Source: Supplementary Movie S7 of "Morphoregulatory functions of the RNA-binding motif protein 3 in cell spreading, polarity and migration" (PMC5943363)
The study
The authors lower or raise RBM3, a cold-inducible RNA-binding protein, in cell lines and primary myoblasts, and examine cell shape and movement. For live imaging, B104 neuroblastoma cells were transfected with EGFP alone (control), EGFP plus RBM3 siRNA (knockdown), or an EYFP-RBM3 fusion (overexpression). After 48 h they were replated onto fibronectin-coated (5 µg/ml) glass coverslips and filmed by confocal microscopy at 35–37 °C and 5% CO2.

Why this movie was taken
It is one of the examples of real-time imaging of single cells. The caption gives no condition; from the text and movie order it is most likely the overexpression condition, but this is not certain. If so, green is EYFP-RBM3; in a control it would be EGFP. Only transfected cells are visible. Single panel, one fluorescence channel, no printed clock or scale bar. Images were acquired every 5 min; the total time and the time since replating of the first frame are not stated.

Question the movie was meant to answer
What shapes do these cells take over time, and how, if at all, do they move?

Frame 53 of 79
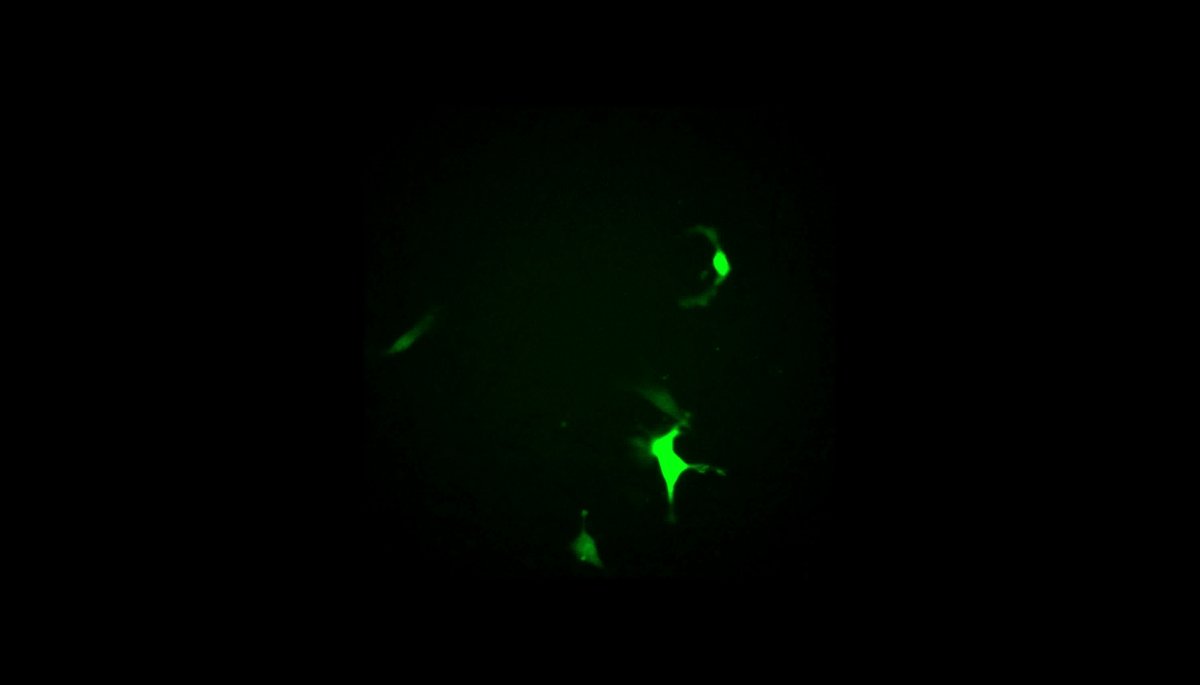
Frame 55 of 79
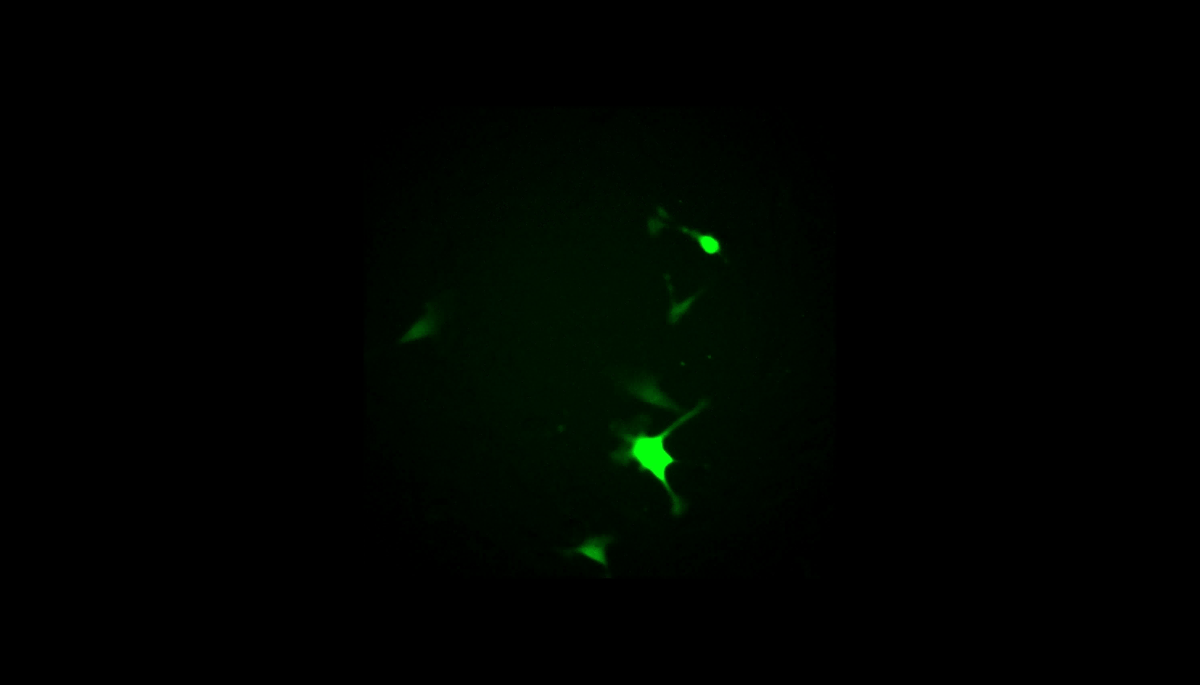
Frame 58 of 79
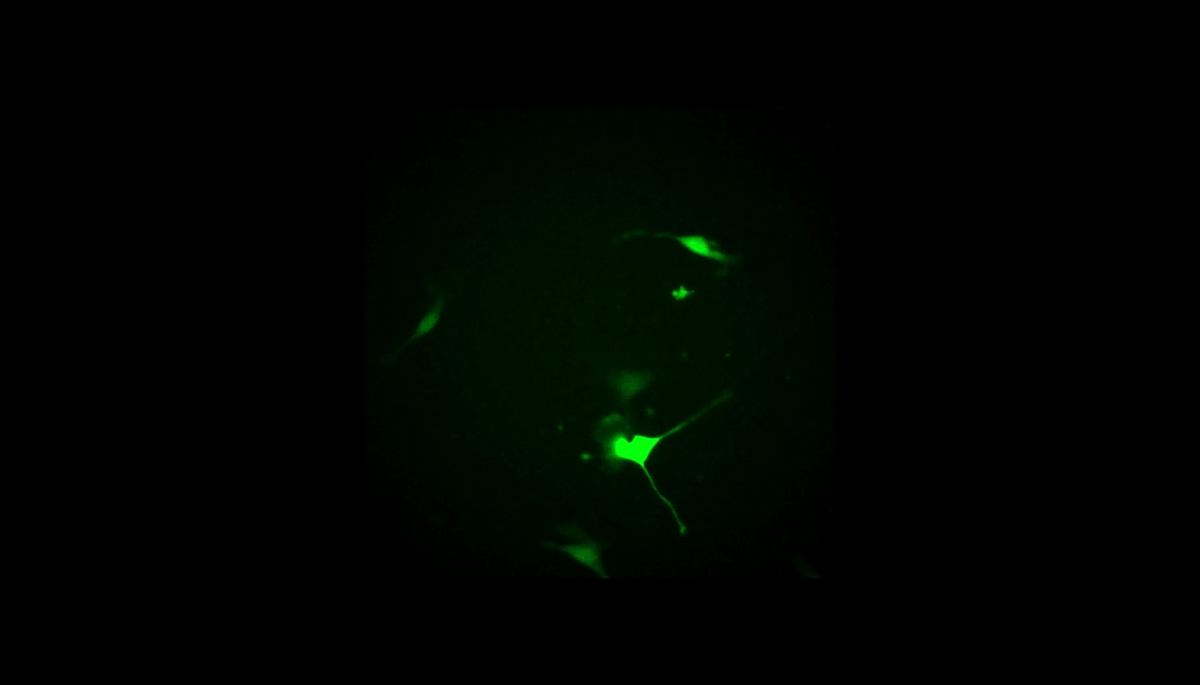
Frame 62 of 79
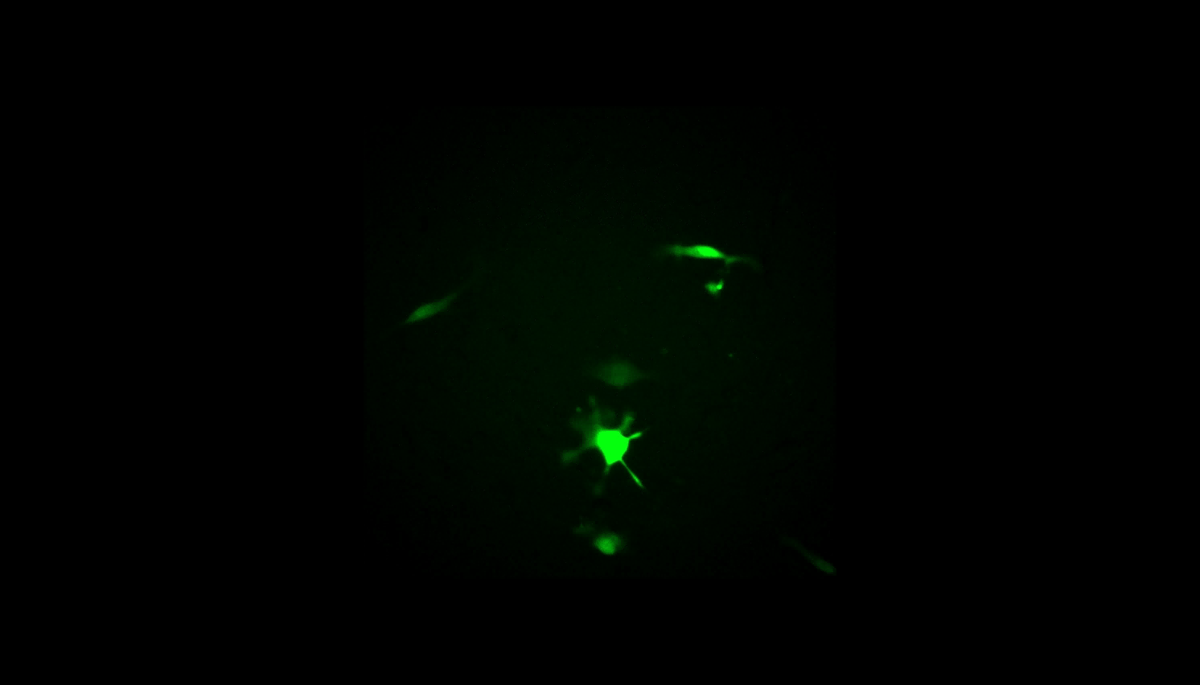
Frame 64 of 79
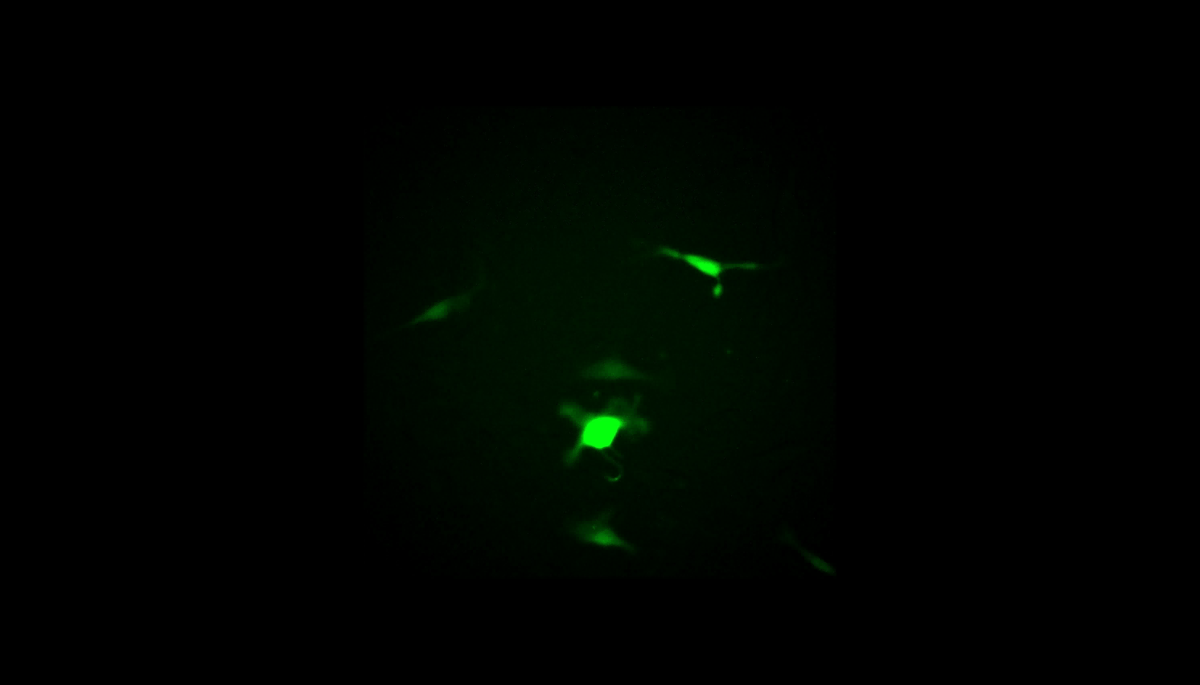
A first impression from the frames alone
A front piece with no visible link contracts and protrudes on its own, then is reabsorbed. Seen: the taut lower link disappears by frame 55. The forked piece then shrinks to a bright clump (56) and puts out short projections (58) while no link to the body is visible. The cell re-engages it (61-62), a stalk appears (63-65), and the piece is absorbed by 70. Known: nucleus-free fragments can keep working actomyosin. Inference: the piece stays connected by a tube too thin to see, or it was severed and fused back. Re-fusion of a shed cytoplast would be unusual, whereas a hidden tether would make this an extreme, reversible necking of one cell. The summary notes the event. The piece's independent contraction while apparently isolated is the part that most needs explaining.

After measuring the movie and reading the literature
A cell takes back its stranded front piece
In one event, a moving nerve-tumour cell left behind a piece holding nearly a fifth of its visible fluorescence, showed no continuous link to it for about 20 to 30 minutes, and then took it back; whether a strand too thin to see joined them all along was not settled.

This is one event in one cell. What cannot be tested comes first: with one cytoplasmic channel, 5 min sampling and compressed 8-bit video, membrane continuity between piece and body is out of reach, and the test that could be run found no link in two key frames.

The event is clear at full resolution. In frame 54 the forked end of the former front is held by a taut link. By 55 the link is two tapered stubs, and in 56 the fork is a bright clump 42 px from the body. In 57 it is drawn about 19 px towards the body; in 58 it springs back and rounds. A body process nears it in 60, strands join in 61, a stalk is present in 63, and by 70 nothing separate remains. There is no continuous link in 5 of 5 frames 55-59.

The piece carries 18-19% of the measured fluorescence, flat from 56 to 62. The total falls about 8% around merging, with many clipped pixels, so it is consistent with absorption but does not prove it. A control cell is steady.

Was it severed? The gap test finds nothing in 56 or 59, is inconclusive in 55, and is above background in 57 and 58, where tip blur may explain it. The same test found known faint links in this cell in 7 of 7 gap frames, which counts against a similar link here. Synthetic links show it would still miss a strand below about 5-17% of the earlier link.

Other gaps help, within limits. The right tail and upper arm become continuous again. A left-behind dot, unlinked in 3 of 3 tested frames, returns along the old tail, followed by eye. In S4 one isolated-looking piece is later seen on a beaded thread and retracted. In control S2 one blob is never recovered. So 2 of 3 followed front pieces returned, in 2 of 4 fields. Because one is in a movie listed as knockdown, return is not confined to overexpression; no rate is claimed.

I favour reversible necking with a hidden strand for at least part of the gap (about 60%); true severing and re-fusion stays open (about 30%). Recoil of a released process could explain the contraction (inference), and 'protrudes on its own' rests on a few pixels in one frame.

The passages and Figure 3 examined do not report the event; supplement pages 3-13 were not viewed. The nearest opened paper shows active anucleate fragments after cutting, without return in the passages read. What is left as new is the spontaneous take-back of an isolated-looking front piece.

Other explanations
1. Full severing for some 10-30 min, then re-fusion of a shed cytoplast. About 30%. For: no gap signal in f56 and f59 although the test found known links in 7 of 7 frames; rebound in f58; body process reaching out in f60; flat fluorescence while apart; S2 shows 1 front blob lastingly isolated. Against: a strand under about 5-17% of the f54 link would be missed; S4's piece proved threaded; flat fluorescence also fits a narrow tether.
2. Severed, then engulfed rather than fused. About 5%. Stalk (f61-65) and smooth merging favour continuity, but one cytoplasmic channel cannot tell.
3. Separate cell or debris. Under 2%. The piece is continuous with the body in f53-54 and gone after absorption.
4. Focus or display hiding an ordinary thick link. About 3%. Body, piece and a control cell stay bright and background is steady; a process arching out of the plane is possible.
No identical neighbouring frames; a missing frame cannot be excluded.

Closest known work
Nearest opened: PMC4552846 (passages read): Dictyostelium and leukocytes cut by microneedle; anucleate fragments keep extending blebs. Same: nucleus-free pieces stay active. Differs: cut by hand; no return to the parent in the passages read. Left as new: a spontaneous, isolated-looking front piece taken back by its own cell (1 event here, 1 similar in S4).
PMC7842913 (passages read): cells failing to release the rear elongate and fragment. Differs: bacterial effector; no reabsorption in the passages read.
PMC9950420, PMC10397319, PMC11081009 (abstract openings only): migrasomes, swellings on thin retraction fibres. Same: swellings on thin fibres. Differs: described as left behind, not taken back.
PMC10167995 (abstract opening only): severed C. elegans axon pieces rejoin by fusion. Same: a cut piece regains continuity. Differs: neurons after injury.
PMC13419584 (abstract opening only): motile anuclear neutrophil cytoplasts; no re-fusion in the opening.
The search covers titles and abstracts of open papers only.

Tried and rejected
A least-cost path search for the link gave an error, then no output; replaced by the arc test. Gain of material while isolated: dropped, signal is flat from f56 and the rise is confined to 54-56. Global brightness change: dropped, control cell steady. Debris or a separate cell: rejected. S2 blob as a repeat of the return: rejected, it never returns. The f57 and f58 gap signals as proof of a link: dropped, tip blur could give both. Conversion to micrometres: not attempted, S7 has no reliable scale.

